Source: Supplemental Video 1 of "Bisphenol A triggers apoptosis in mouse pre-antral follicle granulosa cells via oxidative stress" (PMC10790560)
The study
The authors isolate granulosa cells from pre-antral follicles of 10–12-day-old ICR mice, grow them in primary culture, expose them to bisphenol A (BPA, an endocrine-disrupting chemical used in plastics) at 0 to 200 µM, and test viability, cell cycle, oxidative stress and gene expression, mostly after 12 h.

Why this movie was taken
It follows living cells continuously after BPA exposure, alongside the fixed-time assays. Cells were filmed on a live cell workstation. Grey is a transmitted-light view of the cells; red is most likely propidium iodide (PI), a DNA dye that enters cells whose membrane has lost its integrity. One field, one panel, with no labels or printed clock. The text describes 30 h of continuous observation; 181 frames would fit one frame every 10 min, but the interval is not stated. The BPA dose in this movie and the scale are not given, and no untreated control is shown.

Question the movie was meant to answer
Do the shape of the cells and their PI signal change over time during BPA exposure, and if so, when and in how many cells?

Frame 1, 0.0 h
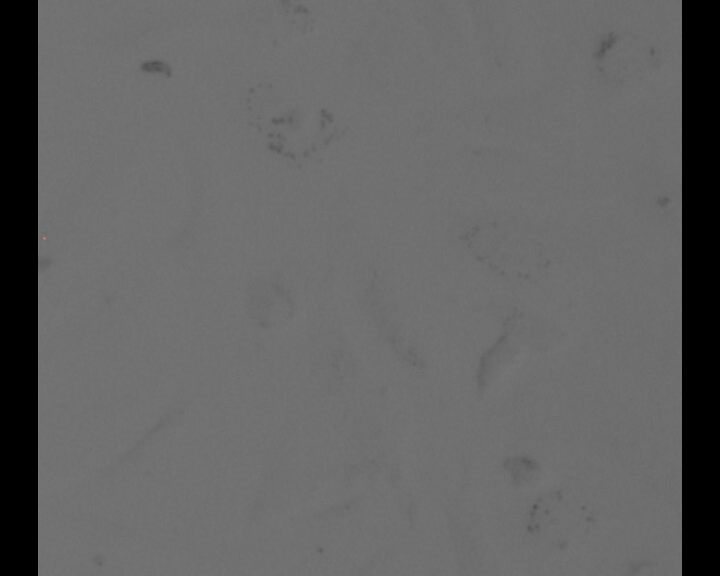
These are granulosa cells, the somatic cells that surround the oocyte in a pre-antral follicle. There they feed the oocyte through gap junctions, divide as the follicle grows and later make estradiol; here they grow as an attached layer without an oocyte. BPA binds estrogen receptors weakly and, at the micromolar doses used in this study, can also stress mitochondria and raise reactive oxygen species. The movie asks whether that stress ends in death. A living cell's plasma membrane keeps PI out; once it fails, PI reaches the DNA and the nucleus lights up.

At the start, the cells appear alive and well attached. They are spread so thin that they barely alter the transmitted light, and most borders cannot be traced, so I would not count cells yet. Several show dark granules arranged in arcs around a clear, roundish area, probably lipid droplets or lysosomes crowded around the nucleus; steroid-producing cells commonly store lipid. A few compact dark bodies may be rounded cells or remnants from the isolation. No nucleus is PI-positive: the only signal is a speck at the field's edge, far smaller than a nucleus and probably a camera artefact. Membranes are therefore intact, though early, reversible stress would not show in this readout.

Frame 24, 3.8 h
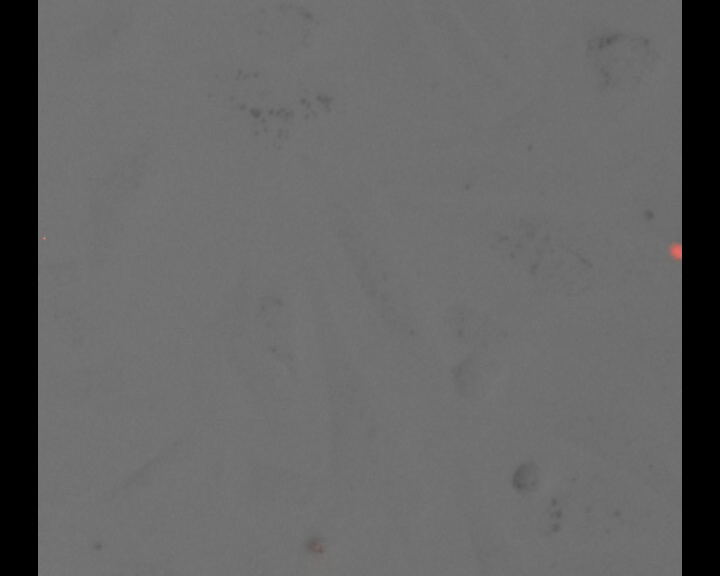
The attached cells still keep PI out after almost 4 h, so BPA has not caused widespread membrane failure. They remain active: granule clusters persist but rearrange, the upper-left cell's arc opening into a band, and the granular cell right of centre shifts sideways. The thick-edged cell near it flattens, the opposite of the shrinkage expected in a dying cell.

The first nucleus-sized PI signal enters from the right edge at about 2.5 h and is more fully in view by 3.8 h. It was probably a dead cell drifting in, already permeable, so its membrane failure cannot be timed. A compact dark body near the lower border, present from about 0.7 h without PI, rounds up and gains faint, patchy PI from about 3.2 h. That suggests a small, shrunken cell or fragment starting to leak. The lower-right cell was compact from the start and keeps changing its outline until about 3 h, when it becomes fully round; it stays PI-negative, so rounding alone does not mean death; detachment, mitosis or early apoptosis all remain possible.

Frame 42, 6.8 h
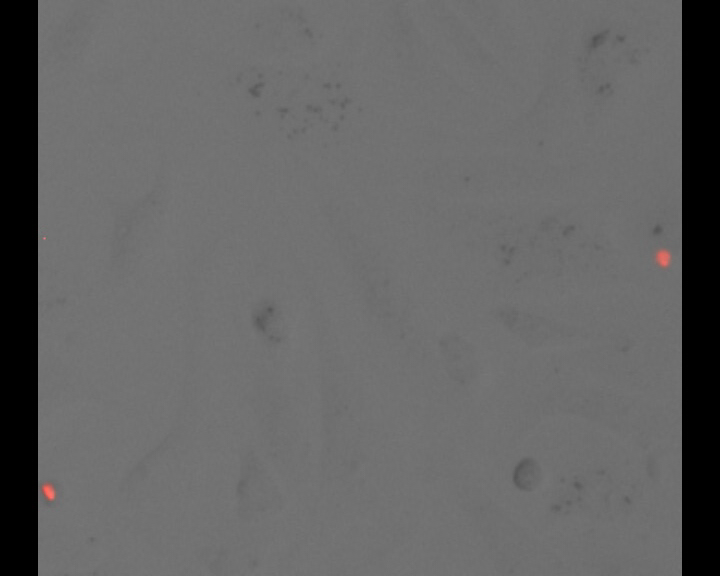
Most attached granulosa cells still keep PI out and remain motile at 6.8 h. Right of centre, two thin cells that had overlapped or lain side by side move apart, one elongating, which requires working adhesion and cytoskeleton. The upper-left cell's granules spread from a band back around a clear area, probably its nucleus.

One cell left of centre changes abruptly: between 6.3 and 6.8 h its scattered granules gather into a compact, dark crescent without PI. It is probably contracting and rounding, either entering mitosis or beginning to die. The lower-right cell, compact since the start, has now stayed fully round and PI-negative for about 3.5 h, long for ordinary mitosis; arrest, detachment or slow death fits better.

A bright PI-positive nucleus appears at the lower-left edge between 6.7 and 6.8 h, but it may have drifted in already dead. The faintly PI-positive body near the lower border jumps onto one attached cell, then near another, and is gone by 4.8 h, so it was probably loose dead material rather than an attached cell starting to leak.

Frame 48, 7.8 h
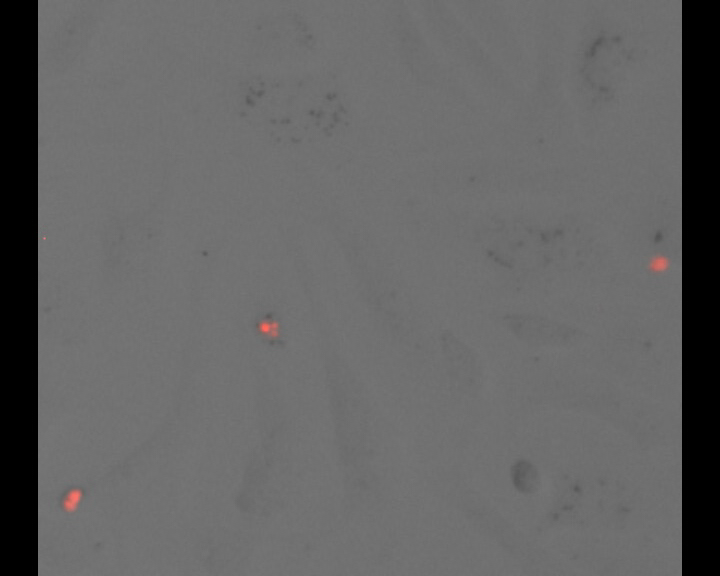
The cell left of centre that had contracted has now died, the first membrane failure of an attached granulosa cell that this movie actually times. Its DNA admits PI between 6.8 and 7.0 h, within about 40 min of the start of its contraction, which rules out healthy mitosis. PI marks one larger and several smaller round bodies rather than a single oval nucleus, so the chromatin has probably condensed and fragmented. That favours apoptosis with rapid loss of membrane integrity (secondary necrosis), though PI alone cannot identify the pathway. A faint PI haze beside the cell, visible only at 7.0 h, may be nucleic acid escaping as the membrane ruptured. The fragments then stay in place.

The two-lobed PI-positive body at lower left turns and drifts inward, supporting the view that it is loose and already dead. The other attached cells exclude PI and keep shifting their granules and shapes, and the rounded lower-right cell also remains PI-negative. Death is therefore asynchronous so far, and without a control it cannot be assigned to BPA.

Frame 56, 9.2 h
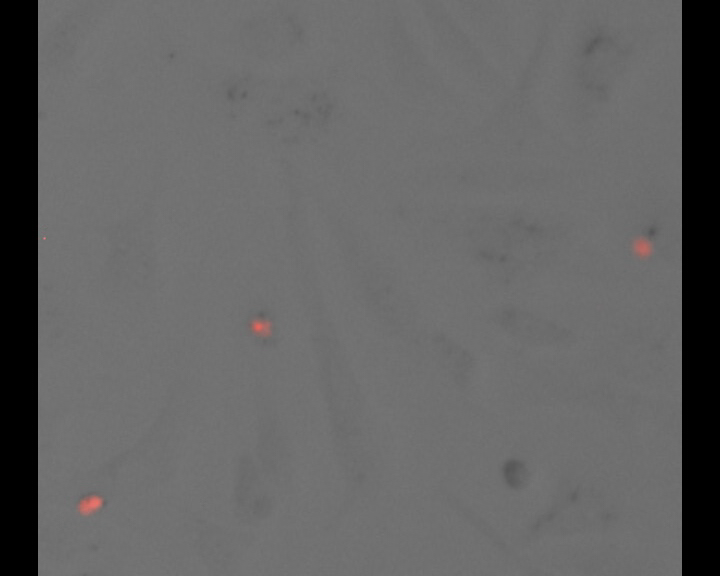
No further granulosa cell loses its membrane in this interval, so the death timed at 7.0 h is not yet the start of a wave. The attached cells still exclude PI and keep remodelling. In the granular cell beside the rounded lower-right cell, the granules line up more tightly in an oblique row, probably as that edge of the cell draws in, and the thin cells near the lower border change outline. The rounded cell itself keeps PI out about 6 h after it became fully round, so its membrane still holds even though it has not re-spread.

The dead cell left of centre stays in place, with no sign of a neighbour engulfing it. Its PI-positive fragments look softer and dimmer, but granules blur across the field too, so focus drift explains this better than DNA loss. The other two PI-positive bodies turn or drift inward, as loose corpses would.

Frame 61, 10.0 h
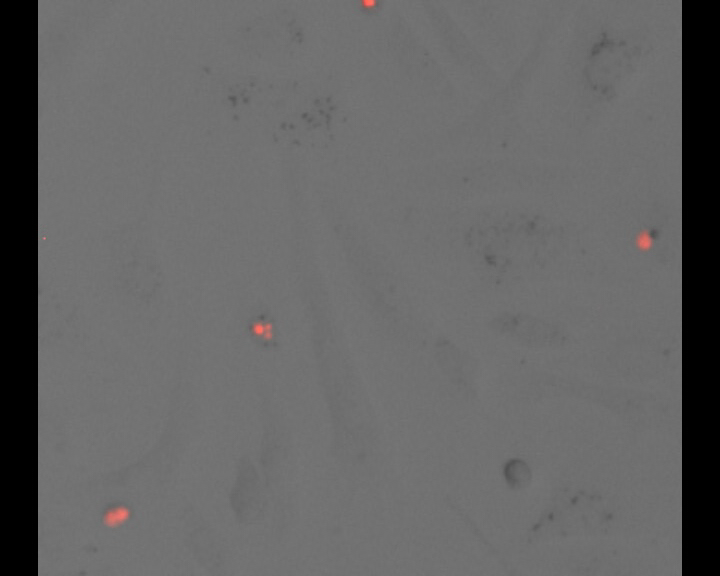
No attached granulosa cell in full view loses its membrane between 9.2 and 10.0 h, so the death timed at 7.0 h still stands alone. A compact PI-positive body does appear at the top edge by 9.7 h. The field had sat at the same height several times earlier without PI there, so the signal is new; most of it lies out of view, so I can't tell whether a cell there has just died or a corpse has drifted in.

As focus recovers, the dead cell left of centre again shows one larger and two smaller PI-filled bodies. Its dimming was therefore optical: its condensed chromatin is still there about 3 h after rupture, with no sign that neighbours have cleared it. The lower-left corpse keeps drifting inward.

The granular cells exclude PI and keep their granules around clear, probably nuclear areas. Beside the rounded cell, the oblique row of granules persists in sharp focus along the cell's drawn-in edge, so that reshaping was real rather than a blur effect. The rounded cell remains PI-negative at 10 h: its membrane holds, but it hasn't re-spread.

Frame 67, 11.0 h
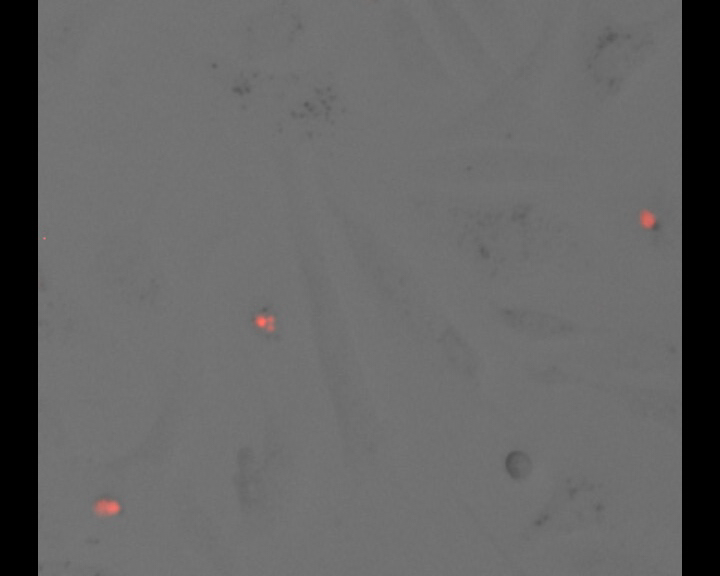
No attached granulosa cell in full view loses its membrane between 10.0 and 11.0 h, so one timed death in 11 h still looks like sporadic loss rather than a coordinated response. The PI-positive body at the top edge slips out of view as the whole field shifts slightly, so its exit is not a cell-fate event, and I don't count the body as a timed death because most of it was never in view.

The two loose corpses move relative to the attached cells. The right-hand one passes around a dark remnant that itself stays nearly in place, while the lower-left one turns and reverses its inward drift, which fits passive movement in the medium. The dead cell left of centre, by contrast, holds its three PI-filled bodies together about 4 h after rupture, so its remains are still anchored and uncleared.

The living cells make only small adjustments: the upper-left granules draw somewhat closer together, suggesting continued organelle movement. The rounded lower-right cell still neither admits PI nor re-spreads.

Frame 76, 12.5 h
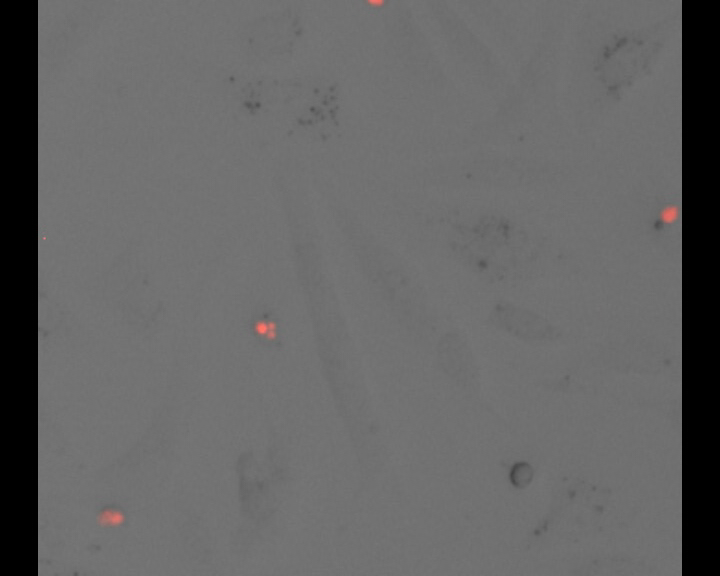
No attached granulosa cell in full view loses its membrane between 11.0 and 12.5 h. The top-edge PI-positive body comes and goes with small shifts of the field but keeps its sideways distance from the attached cells, so it is probably an anchored cell that died near 9.7 h, just out of view. PI also appears briefly at the left edge, and a diffuse patch appears near the top edge only at 11.7 h. Both are probably loose dead material, the latter out of focus, so neither counts as a new death.

The lower-left corpse begins to lose PI, to about two thirds of its 10-h signal by 12.5 h, while the first dead cell's PI does not fall. Bleaching or focus would dim both, so its DNA is probably being lost or degraded; a thin, spread neighbour lies close by.

The living cells still reorganise. Right of centre, the granular cell draws its organelles into a tighter cluster, and the spindle-shaped cell below it tilts and shortens early in the interval. The rounded cell excludes PI; its slightly smaller, sharper outline by 12.3 h could be shrinkage or focus. The first dead cell keeps its three PI-filled bodies about 5.5 h after rupture.

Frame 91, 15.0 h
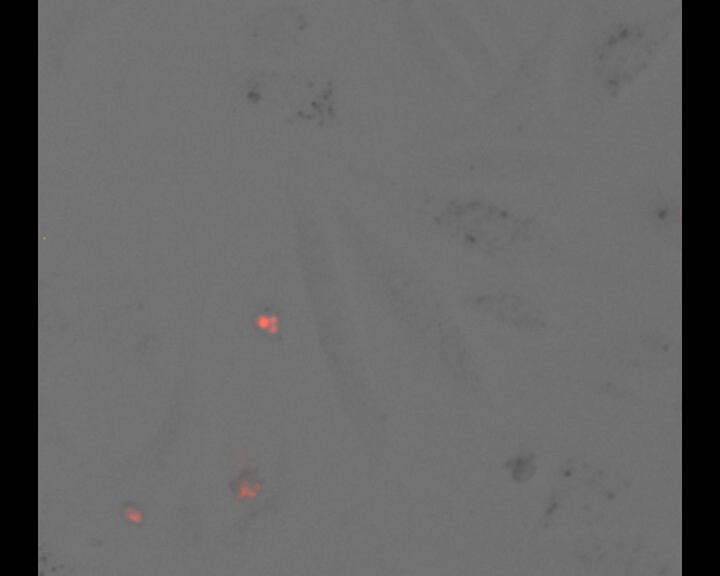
A second attached granulosa cell dies here, and the movie times it: the cell near the lower border, left of centre. Its outline shifts, then between 13.3 and 13.7 h it pulls in to a compact, dark body, probably by actomyosin contraction as its adhesions release. It excludes PI for at least another hour, then admits a trace at 14.8 h and much more by 15.0 h. PI marks several small patches, and a faint haze lies beside the cell, so chromatin fragmentation and leakage of nucleic acid are likely, as in the first death. The shared order of contraction before rupture again favours apoptosis with secondary necrosis, but two deaths in 15 h do not make a wave.

The rounded lower-right cell loses its smooth outline and becomes lumpy, still without PI; it is probably blebbing or collapsing. Other attached cells exclude PI, and the granular cell right of centre re-spreads its organelles around a clear area.

The lower-left corpse loses more than half its remaining PI while its dark body persists, so its DNA keeps disappearing; the first dead cell's signal stays steady. The right-hand corpse drifts out of view and leaves the dark remnant behind.

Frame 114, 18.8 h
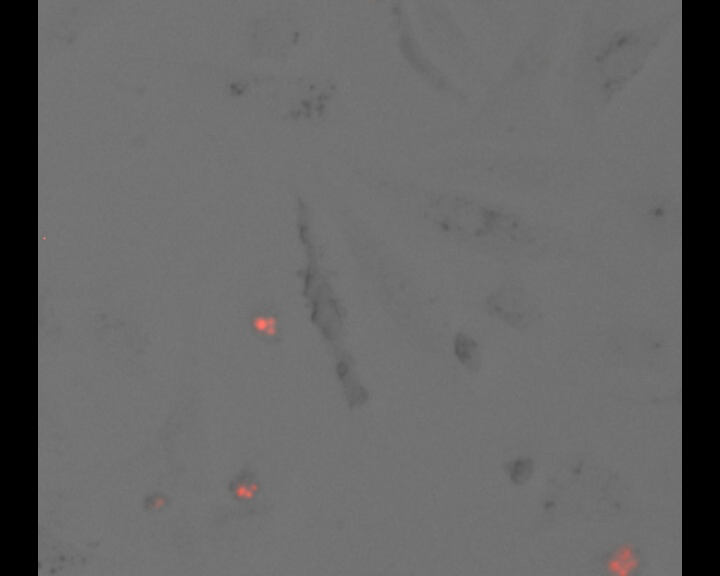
Cell collapse is now clustering: within about 3 h, several granulosa cells contract, which weakens my earlier reading of sporadic loss. A cell at the lower-right edge pulls in to a disc by 16.2 h and admits PI between 17.5 and 17.7 h. Its multiple PI patches suggest fragmented chromatin and repeat the contraction-before-rupture order.

Another compact body appears at the lower end of the central pair between 17.2 and 17.3 h, probably an overlapping cell retracting. The long central cell then collapses between 17.5 and 18.2 h into a narrow, beaded strand, likely through actomyosin contraction and blebbing while its ends remain anchored. A long cell near the top narrows and darkens by 18.8 h. All three still exclude PI, so PI alone undercounts cells in trouble.

The second dead cell's PI patches brighten into distinct bodies by 15.7 h, and its haze fades by 16.2 h, consistent with leaked nucleic acid dispersing. The lower-left corpse falls to about 7% of its 10-h PI signal although its dark body remains, so its DNA is nearly gone. The granular cells and the lumpy lower-right cell remain PI-negative. Without a control, the clustering cannot be assigned to BPA.

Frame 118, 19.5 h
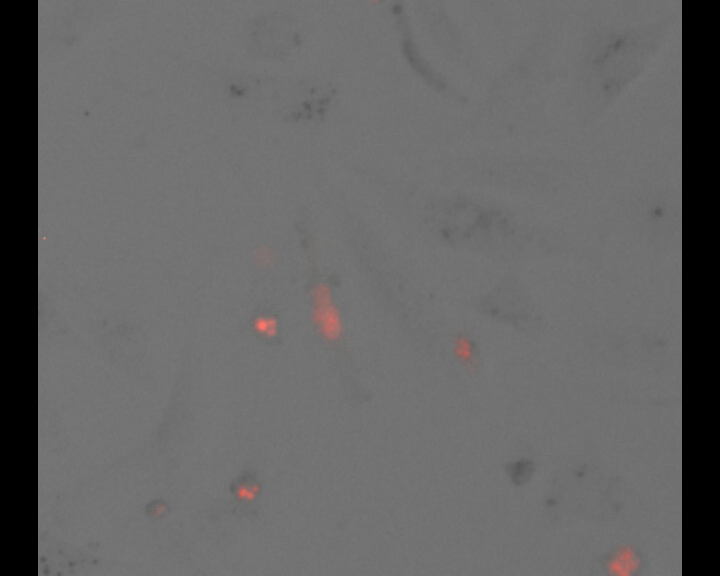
Two more granulosa cells lose their membranes within about 20 min, extending the cluster to three timed deaths since about 17.5 h. The compact body at the lower end of the central pair loses contrast by 19.2 h and clearly admits PI by 19.3 h, about 2 h after contracting. Its PI-stained DNA supports the view that it was a separate cell.

The collapsed central cell holds its beaded shape and excludes PI through 19.3 h, then fails abruptly by 19.5 h: PI fills an elongated mass while the strand almost vanishes in transmitted light. Cytoplasm has probably leaked out, removing the material that gave contrast. The mass is lobed but diffuse, so I can't yet tell whether its chromatin has fragmented. Delayed rupture after contraction again fits secondary necrosis, without proving apoptosis.

The faint PI patch nearby may be floating nucleic acid or debris, so I don't count it. The narrowed upper cell and lumpy lower-right cell still exclude PI.

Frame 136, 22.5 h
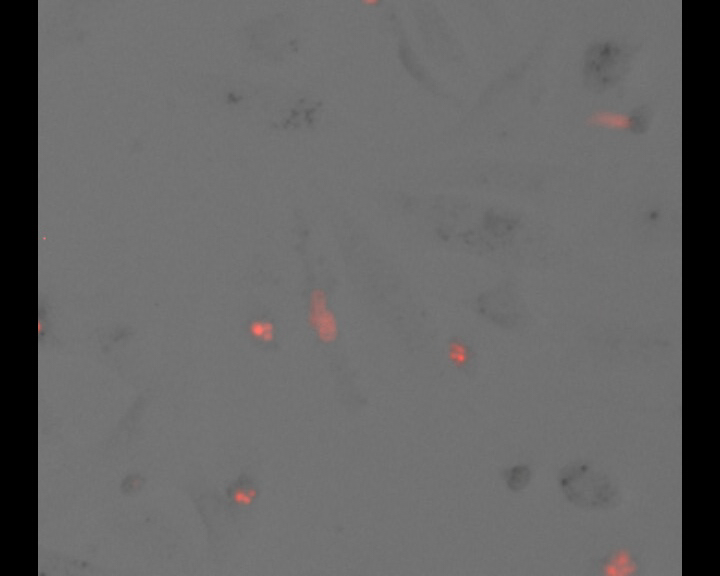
No attached granulosa cell in full view admits PI from 19.5 to 22.5 h, but two more enter the contraction that preceded earlier deaths. The upper-right cell withdraws its spread edges between 20.0 and 21.0 h, then rounds up; the granular cell beside the lumpy lower-right cell shrinks to an oval from about 21.7 h. Both still exclude PI, so they are probably dying, though brief mitotic rounding isn't excluded.

The lower-left corpse has now lost over 99% of its 10-h PI signal, yet its dark body persists and the other corpses stay bright. Its DNA has probably been digested. Engulfing cells do this with lysosomal DNase II [PMC3596287], but nucleases released into the medium could also act.

In the dead cell at the lower end of the pair, PI resolves into separate bodies, indicating fragmented chromatin. The central dead cell instead keeps a smooth, dimmer, elongated PI-positive mass, so its nucleus did not fragment; its death may be more necrotic. The narrowed upper cell pales partly but stays narrow and PI-negative, so it has survived its contraction so far. The lumpy cell rounds again, also without PI. The PI streak at upper right, absent at 22.0 h, is probably a drifting corpse; the left-edge signal can't be timed as a death.

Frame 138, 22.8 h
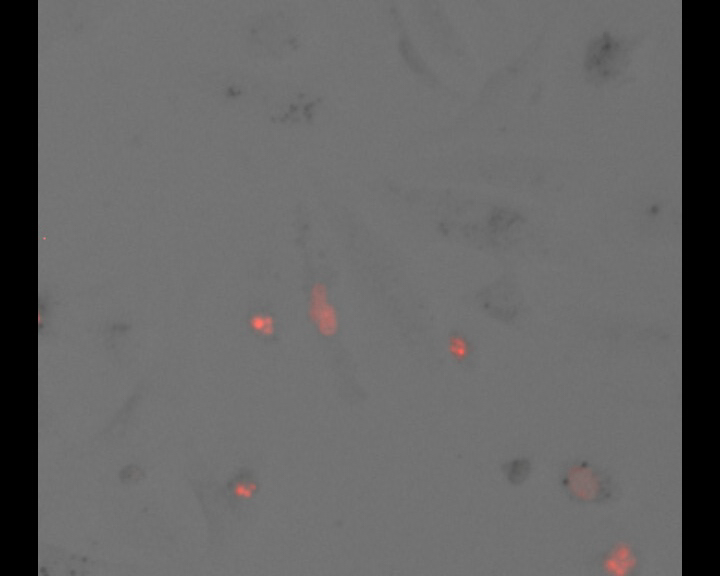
A sixth attached granulosa cell in full view loses its membrane here: the granular cell beside the rounded lower-right cell admits PI between 22.5 and 22.7 h, about an hour after it began shrinking to an oval. PI fills one broad, dim, smooth-edged oval, so its nucleus was neither dividing nor broken into condensed fragments, and mitotic rounding is now excluded for this cell. Its cytoplasm loses contrast in the same step, leaving a few dark granules around the nucleus, probably because soluble contents leaked out while lipid droplets or other organelles stayed behind. Like the central cell, it looks more necrotic than the deaths with fragmented chromatin, so contraction seems to precede two kinds of nuclear outcome, though PI cannot name the pathways.

The contracted upper-right cell and the rounded lower-right cell still exclude PI. The PI streak moves and is gone by 22.8 h, confirming a loose corpse. Without a control, BPA's role remains unproven.

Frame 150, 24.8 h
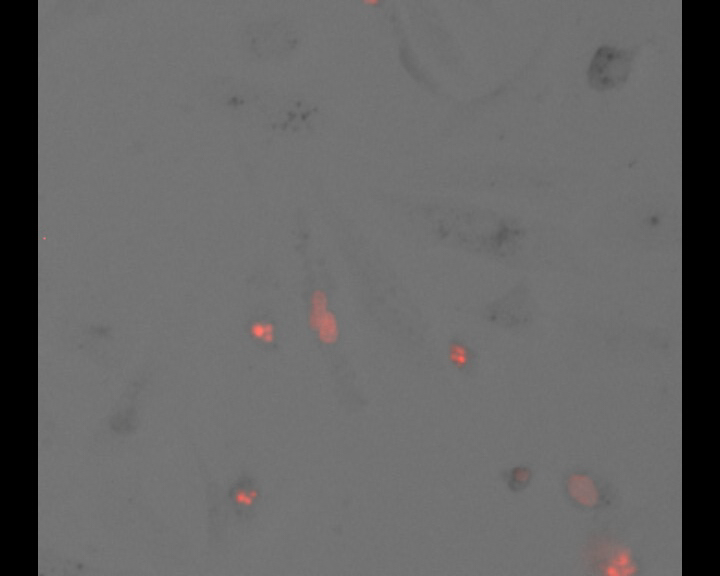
The rounded lower-right granulosa cell finally loses its membrane, the seventh timed death. Faint PI enters it between 23.8 and 24.0 h, about 21 h after it became fully round, and strengthens slightly by 24.8 h. PI fills one small, dim body in part of the cell, suggesting a shrunken nucleus, though fragmentation isn't resolved. Such a long delay shows that PI dates membrane failure, not the start of injury.

The upper-right cell contracts to a smaller, sharper-edged body with a trailing process, still without PI. About 4 h after contracting, it is more likely dying than in ordinary mitosis.

At lower left, the round body that moves up to a spindle-shaped cell is the old corpse, now without detectable PI. It reaches the cell's lower end by about 24.0 h and stays joined to it. The cell is probably drawing in or engulfing it, which would also explain the loss of DNA, though the corpse could simply have stuck to its surface.

The sixth dead cell keeps its smooth nucleus but loses most nearby dark granules, probably as remnants detach. The haze by the lower-edge corpse appears only at 24.8 h; leaked nucleic acid or out-of-focus debris could explain it, so it isn't a new death.

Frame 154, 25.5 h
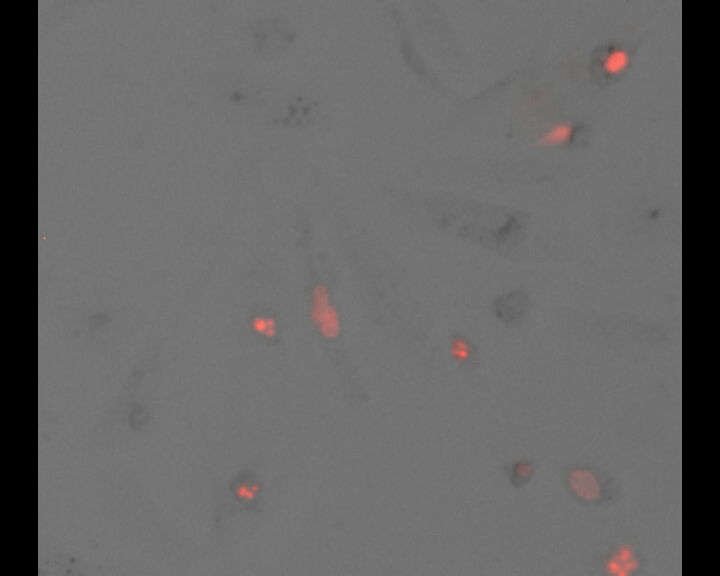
The contracted upper-right granulosa cell loses its membrane between 24.8 and 25.0 h, the eighth timed death and about 4 h after it began to contract. That completes the sequence suspected earlier and makes mitotic rounding very unlikely. PI fills one compact, bright body within the cell, smaller and brighter than the sixth cell's broad nucleus, so the chromatin has probably condensed without visibly fragmenting. The cell body pales at the same step, consistent with cytoplasm leaking out. A faint PI haze beside it fades by 25.3 h; it may be escaped nucleic acid or passing debris.

The cell below the granular cell right of centre draws its triangular outline into a disc by 25.3–25.5 h. It excludes PI and may be starting the same contraction, though its fate is open. At lower left, the PI-negative corpse stays joined to the spindle-shaped cell, which keeps its processes spread, so the cell is alive and the round body is its cargo rather than its own collapsing shape.

The new PI streak with its displaced dark remnant is probably a corpse moving during capture. The lower-edge haze is gone by 25.0 h, which favours passing debris.

